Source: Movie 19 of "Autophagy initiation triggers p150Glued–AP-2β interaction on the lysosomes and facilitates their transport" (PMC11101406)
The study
The authors test whether inhibiting mTORC1 with rapamycin, which induces autophagy, changes the association of p150Glued with AP-2β in neurons and non-neuronal cells, and whether it affects organelle movement.

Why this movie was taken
It is the vehicle control (labelled DMSO; 0.1% DMSO, 2 h) for comparison with rapamycin-treated cells. A living Rat2 rat fibroblast expresses Lamp1-GFP (green), which marks Lamp-1-positive organelles such as lysosomes; it was electroporated about 22 h before imaging. Single panel, spinning-disc confocal. Methods state 3 min recordings at 0.3 s intervals (600 frames); the file has 600 frames but only about 300 distinct ones, so the exact time per distinct frame is unsure. No clock is printed. The scale bar length is not stated; the paper's pixel size (100 pixels = 6.8 µm) suggests about 10 µm.

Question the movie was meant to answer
How do Lamp1-GFP objects move in an untreated cell: which ones move, where, in which direction, how far and how fast?

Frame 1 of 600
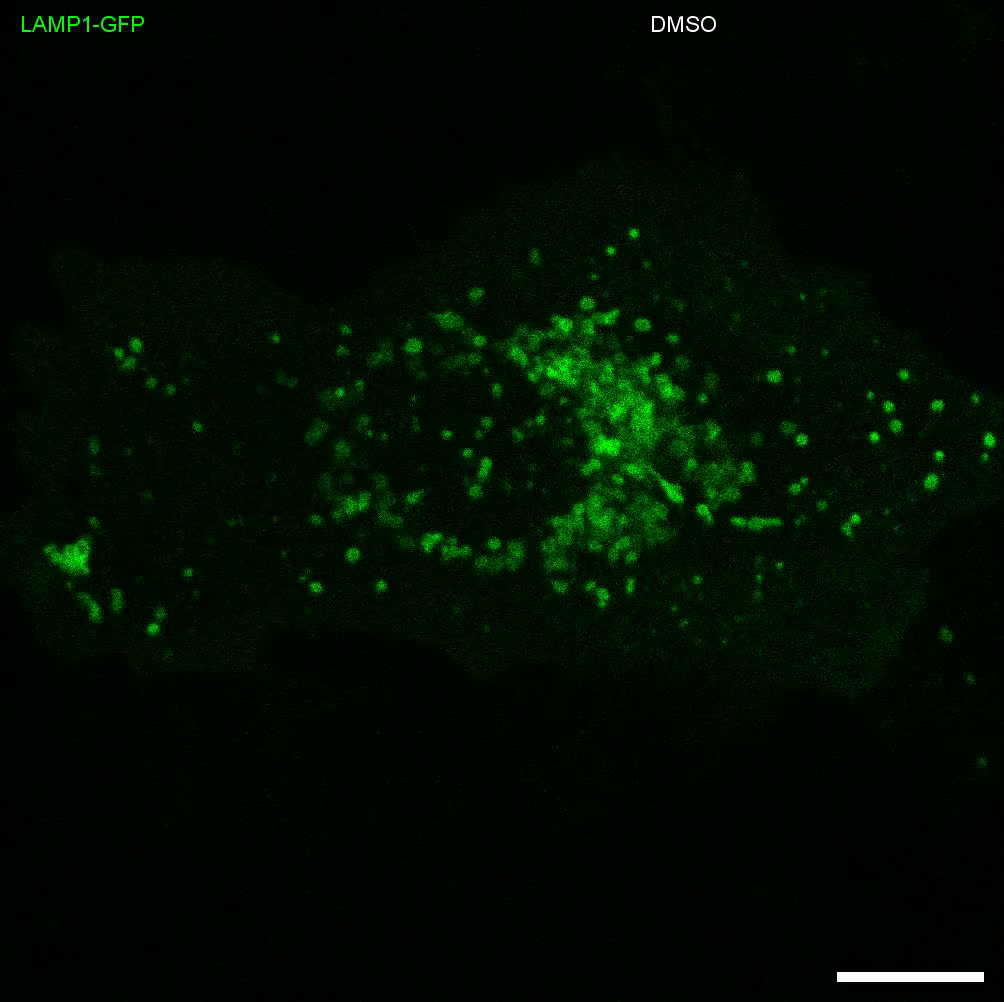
This fibroblast carries its lysosomes and late endosomes, marked by Lamp1-GFP in their limiting membrane, as two connected populations: a dense reserve beside the nucleus and a sparse set spread toward both ends of the cell. The nucleus is unlabelled, but is probably the dark oval ringed by organelles. The crowded cluster on one side of it probably surrounds the centrosome, where microtubule minus ends gather.

In mammalian cells, dynein with dynactin, which includes p150Glued, hauls lysosomes inward, while kinesins carry them outward. Nutrient state and mTORC1 shift that balance. The study asks whether rapamycin changes p150Glued's association with AP-2β and organelle movement; this DMSO cell supplies the baseline, with mTORC1 not drug-inhibited.

Most peripheral organelles are separate, rounded bodies up to about 1 µm wide, but a compact group sits near the end of the cell far from the main cluster, so outward delivery has probably occurred there. Just outside the main cluster, a tapered body and a rod roughly 3 µm long point away from it, perhaps stretched along microtubules, though closely spaced organelles or movement during exposure could look similar. One frame cannot show which organelles are moving, or whether they travel inward or outward.

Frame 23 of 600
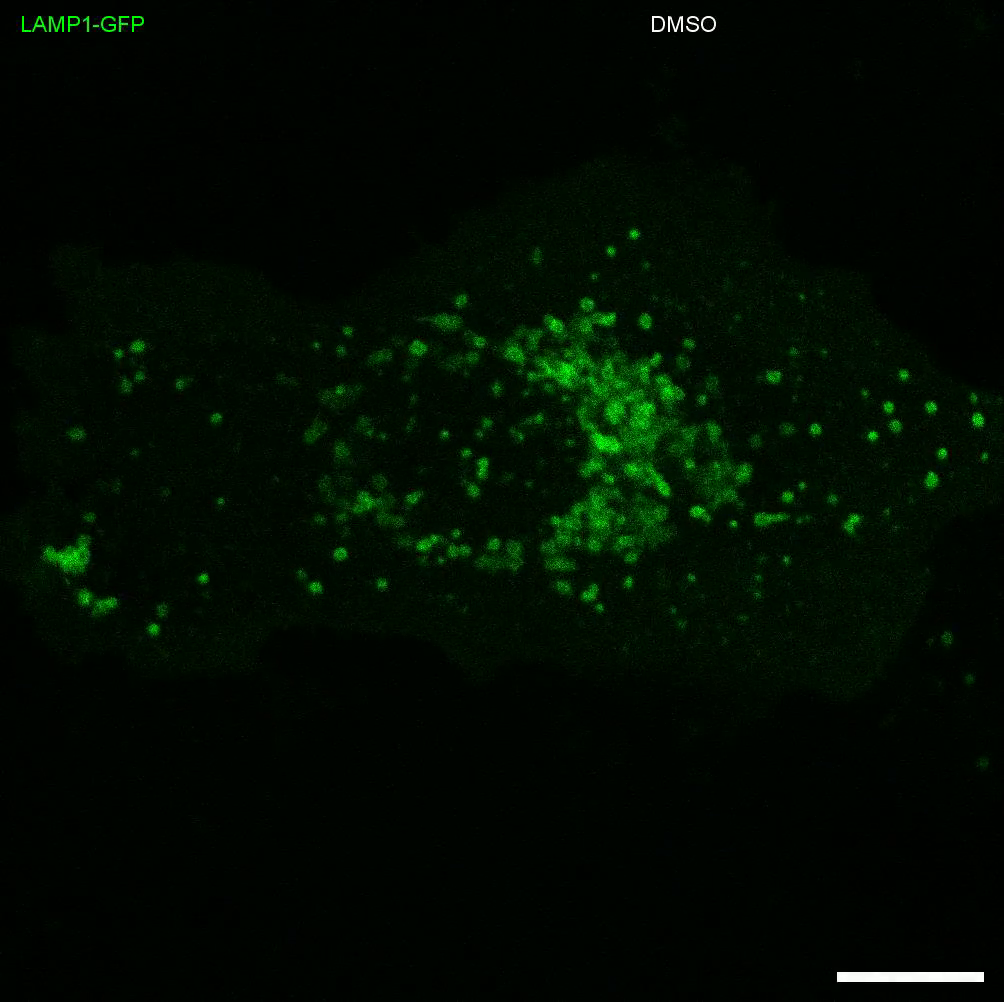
The fibroblast holds most of its Lamp1-GFP organelles in place while a minority move, some outward and some inward, with no cell-wide shift. Several isolated bodies keep their positions to within about half a micrometre, and the juxtanuclear cluster keeps its outline, probably because tethering, crowding or opposed motors limit net travel.

The clearest run is on the nucleus's far side, where one organelle sits still and then travels nearly 3 µm inward in about 5 s before stopping beside others at the nuclear rim. A pause followed by straight travel suits dynein–dynactin. Beyond the cluster, another creeps about 1 µm outward, and two at the far end appear to move 1 to 1.5 µm toward the nucleus while the compact group stays put; these steps are too short to exclude diffusion or microtubule movement.

The rod just outside the cluster parts early: a small piece remains on its nuclear side while the longer part shifts slightly outward. This could be membrane fission, or two touching organelles separating. The tapered body pulls back almost 1 µm and loses its thin tail, so its stretched shape was transient.

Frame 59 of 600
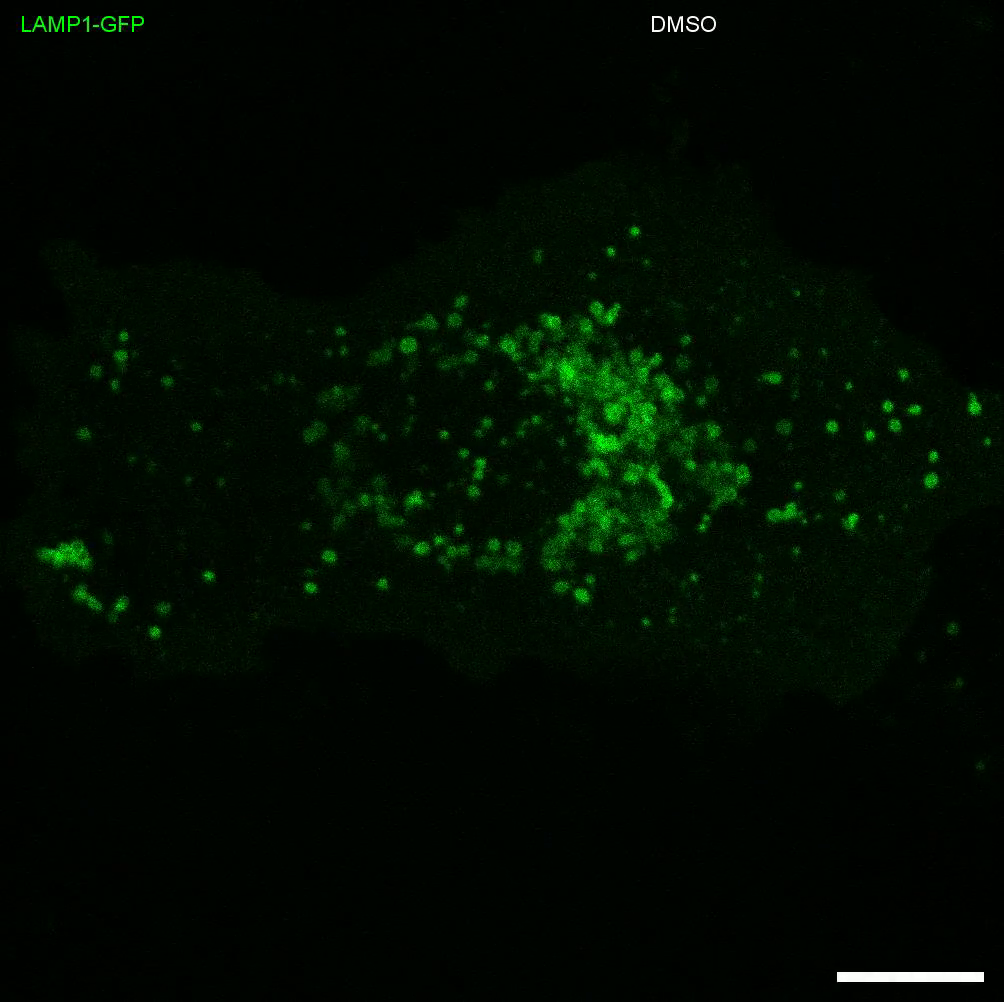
Single Lamp1-GFP organelles keep shuttling short distances both ways, while encounters beside the nucleus reshape their neighbours. A bright body at the outer edge of the juxtanuclear cluster moves about 2 µm inward, the last 1.2 µm of it at a steady 0.4 µm/s or so. It ends against a rod in the cluster, which then looks like a continuous curved tubule about 2.5 µm long. This slow, straight approach would suit dynein–dynactin pulling along a microtubule. The join could be docking or fusion, since Lamp1 marks only membrane and cannot show mixing of contents.

Farther out, the rod that parted earlier gains a side body as a nearby organelle closes on it, so contacts form as well as break.

At the near end of the cell, one organelle shifts about 1.2 µm outward while another appears to go as far inward; at the far end, one appears to move about 1.5 µm outward. The main cluster and the distant compact group persist, so traffic is exchanging individual organelles without redistributing the population.

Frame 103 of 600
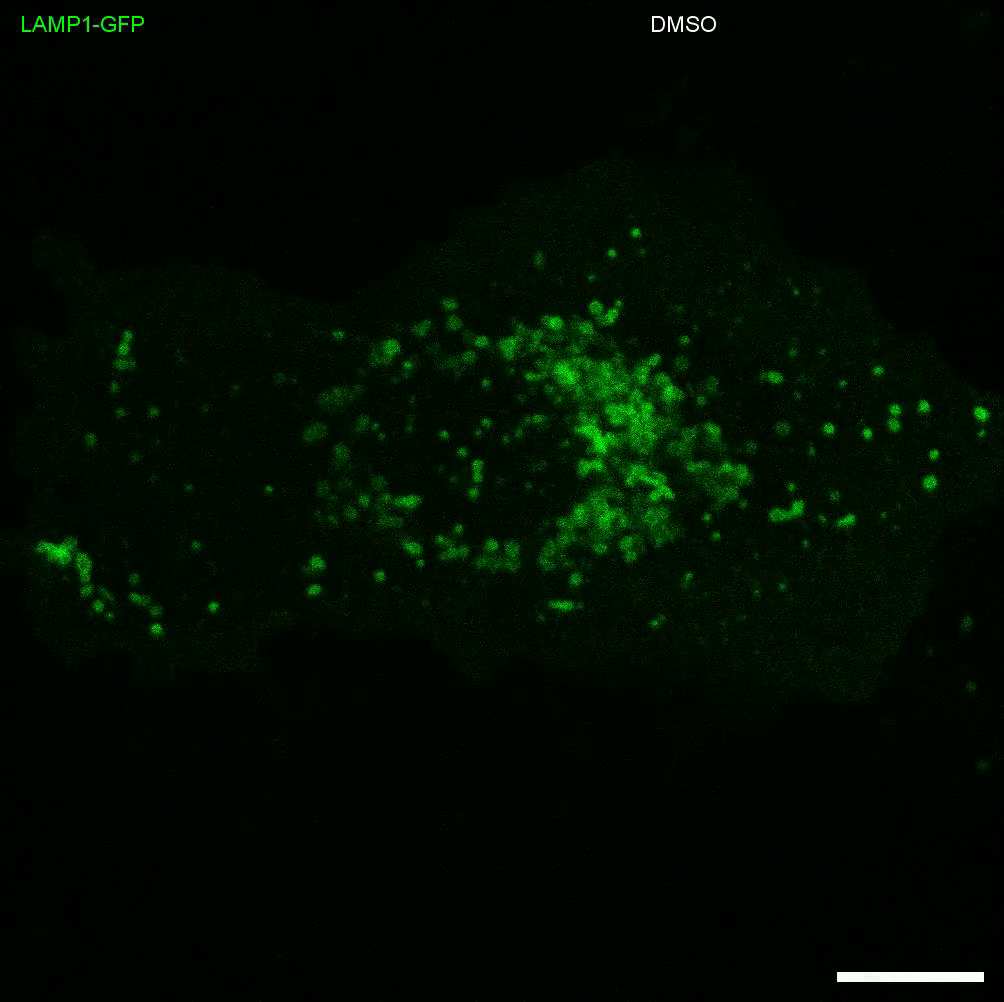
The fibroblast keeps its juxtanuclear cluster in place while single lysosomes move, make contact and change shape. A bright Lamp1-GFP body on the nuclear rim sits still, then moves about 1.5 µm away from the cluster over 4–5 s and stops against a dimmer neighbour. The two stay together, so they have probably docked. Such a pause and directed move suits kinesin-driven outward transport. Between the nucleus and the far end, a smaller organelle goes farther, about 3.5 µm outward in two steps.

Just outside the cluster's lower edge, rounded bodies give way to a bent rod about 2 µm long, which swings until it lies along the cell's long axis. Motor pulling on a membrane anchored at one end could draw out such a tubule, though two organelles lining up could look the same.

The curved tubule seen earlier persists, then buckles into a zigzag, so that join outlasted a brief brush, though fusion remains unproven.

At the far end, bodies separate from the inner side of the compact group and string out below it as a chain, so its cohesion is only temporary. Most near-end organelles shift less than 1 µm.

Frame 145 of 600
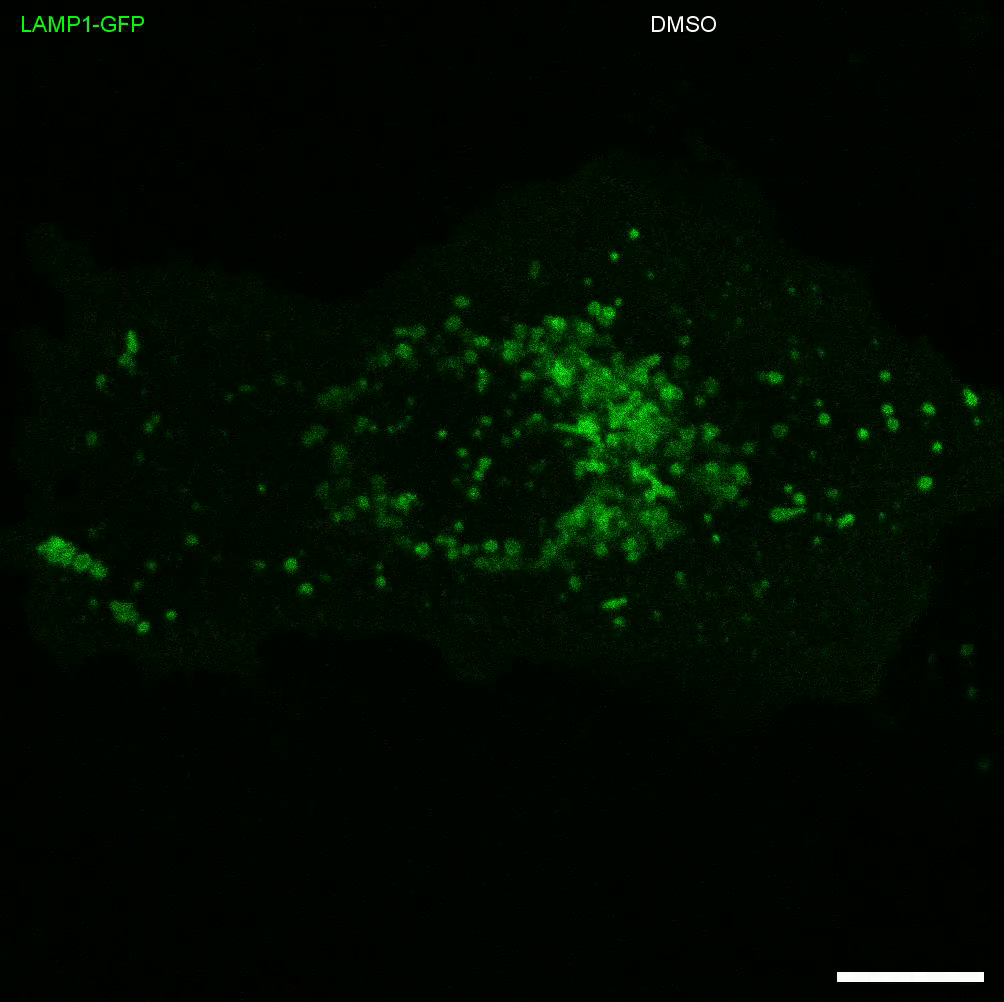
The fibroblast's lysosomes and late endosomes keep making brief, saltatory runs around a stable juxtanuclear pool. Below the cluster, the rod separates into two Lamp1-GFP bodies. The leading one advances in steps for about 3.5 µm and lengthens again as a small body meets its front; the other lags, then covers about 3 µm within roughly 2 s to draw level beside it. Such a shared path at this speed suits motors on one microtubule track, or on neighbouring ones. Since the run passes alongside the cluster, it cannot be assigned to kinesin or dynein. The rod was either two aligned organelles or a tubule that divided.

At the nucleus's far side, one organelle moves about 1.6 µm outward and halts, while its neighbour dips inward, then reverses, as opposing motors could produce. The pair thought docked on the nuclear rim now appears to come apart, so that contact was probably transient.

The far-end chain regathers into a tight row and a smaller group, while the zigzag tubule persists and most near-end organelles barely shift.

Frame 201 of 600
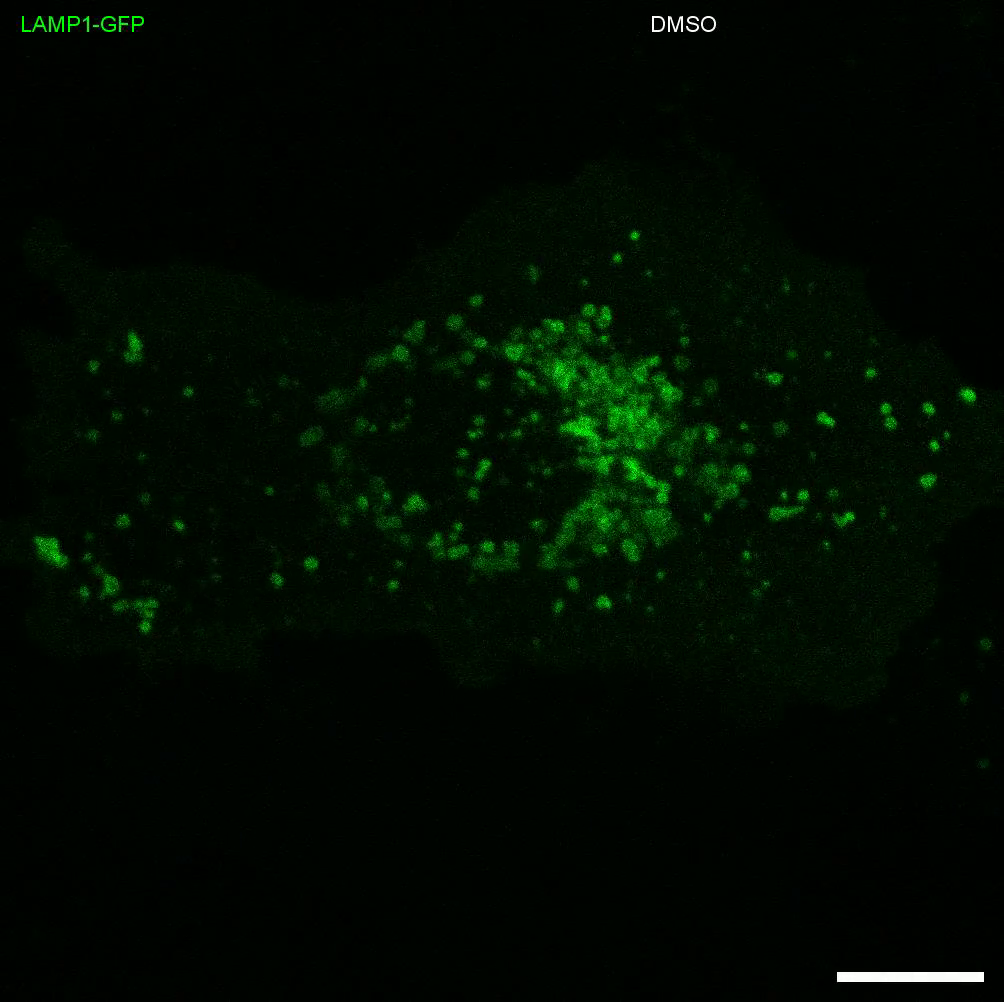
One lysosome or late endosome makes the fastest run so far while the juxtanuclear pool stays put. Below the cluster, the rod's Lamp1-GFP companion first moves nearly 3 µm toward the near end and lingers for several seconds. It then reverses and covers about 6.5 µm toward the far end in some 3 s, near 2 µm/s, before stopping abruptly. A pause, reversal and straight run at this speed is strong evidence for motors on a microtubule, although a path alongside the pool does not say whether kinesin or dynein pulls. The rod itself shortens to a rounded body.

On the nucleus's far side, two adjacent bodies sit almost still, then pass each other: one goes about 1.5 µm inward, the other about 2 µm outward. Since they share one stretch of cytoplasm, local flow is an unlikely cause; dynein–dynactin and kinesin on nearby microtubules would explain it. Toward the far end, smaller bodies also run both ways, one over 4 µm outward and another about 3 µm inward.

At the far end, the tight row splits: a compact group remains at the margin while inner members line up with the smaller group. The zigzag tubule persists, less sharply bent, and most near-end organelles move 1 µm or less.

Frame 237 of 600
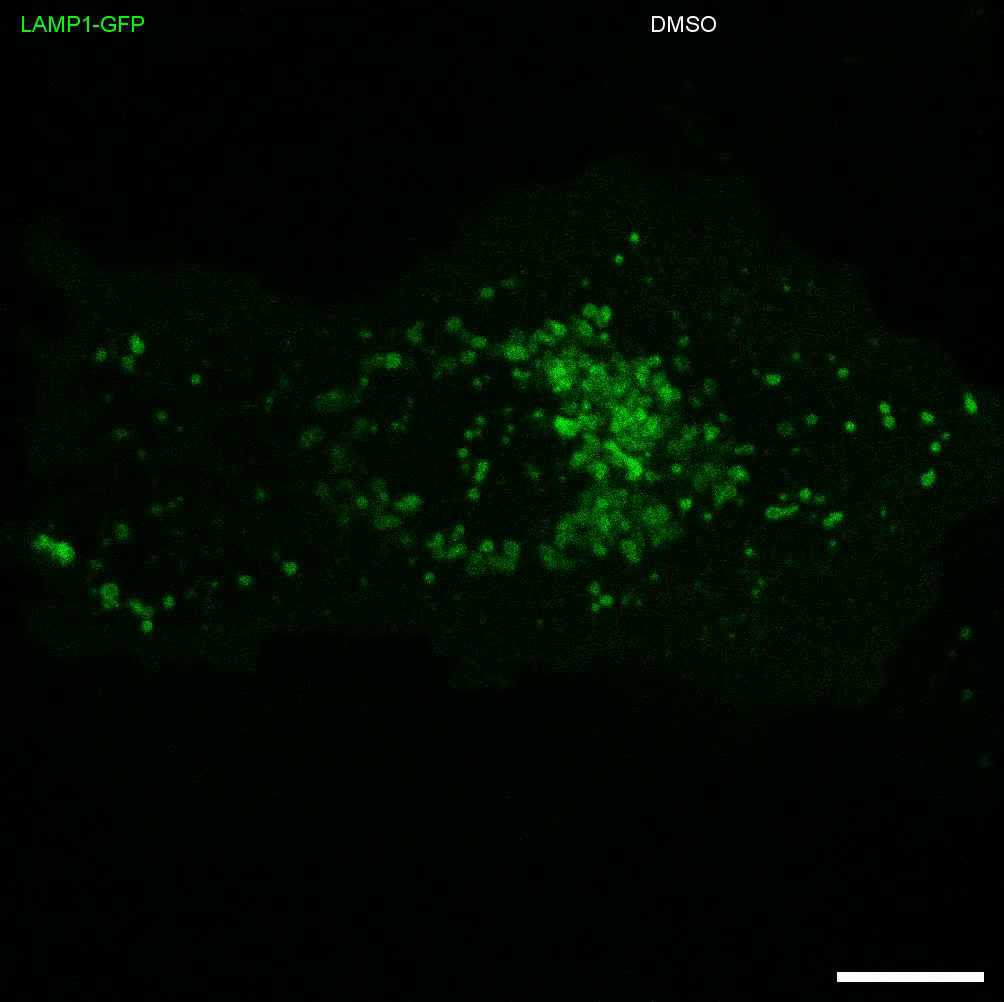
The juxtanuclear pool now appears to release an organelle while contacts elsewhere break and form, so traffic remains a local exchange. The outer end of the persistent zigzag tubule shortens as a round Lamp1-GFP body parts from it early, then creeps steadily outward for about 1.7 µm at only 0.1–0.2 µm/s. Outward pulling, perhaps by kinesin against drag or an opposing motor, may have split the tubule, but undocking of an attached organelle would look the same. What remains is a straighter rod.

Toward the near end, an elongated body resolves into two, which part by about 2.5 µm, one inward and the other outward. Opposing motors on separate organelles, or on one dividing organelle, could do this. Another organelle there moves nearly 2 µm inward. Below the cluster, two small bodies appear to converge on the rounded former rod and remain in contact.

On the nucleus's far side, two neighbours shift outward by about 1.5–2 µm. The compact far-end group stays at the margin, while the chain beside it loosens.

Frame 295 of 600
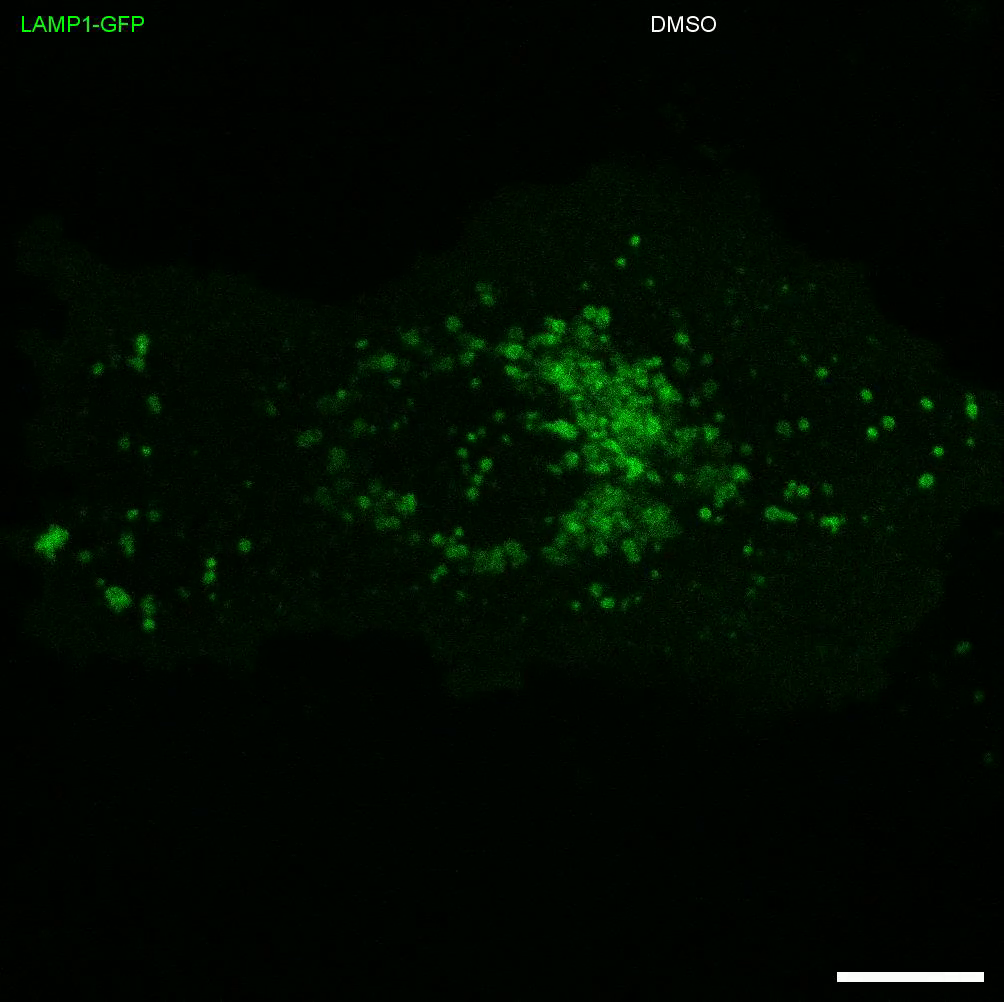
A lysosome or late endosome makes the longest inward run so far, supplying the juxtanuclear pool from the near end. This Lamp1-GFP body first lingers, then advances steadily along a nearly straight path, slows at the cluster's upper margin and stops by a dimmer organelle. It covers about 6.3 µm, most of it at roughly 0.6 µm/s with a peak near 1 µm/s. Such sustained, directed travel is hard to explain by diffusion and strongly suits dynein–dynactin on a microtubule, although neither is labelled. Docking on arrival is possible; fusion cannot be judged.

Its neighbours do not follow: farther toward the near end, one shifts about 1.6 µm inward and another as far outward, which argues against bulk flow.

Toward the far end, two organelles move about 2.5–3.5 µm outward, probably by kinesin, the farther-travelled one mostly late in the interval. The marginal group there draws into a rounder clump. The main cluster and its straightened rod persist, so individual deliveries do not redistribute the pool. Meanwhile the cell edge below the nucleus pushes out by about 1 µm, a small local protrusion, probably actin-driven.

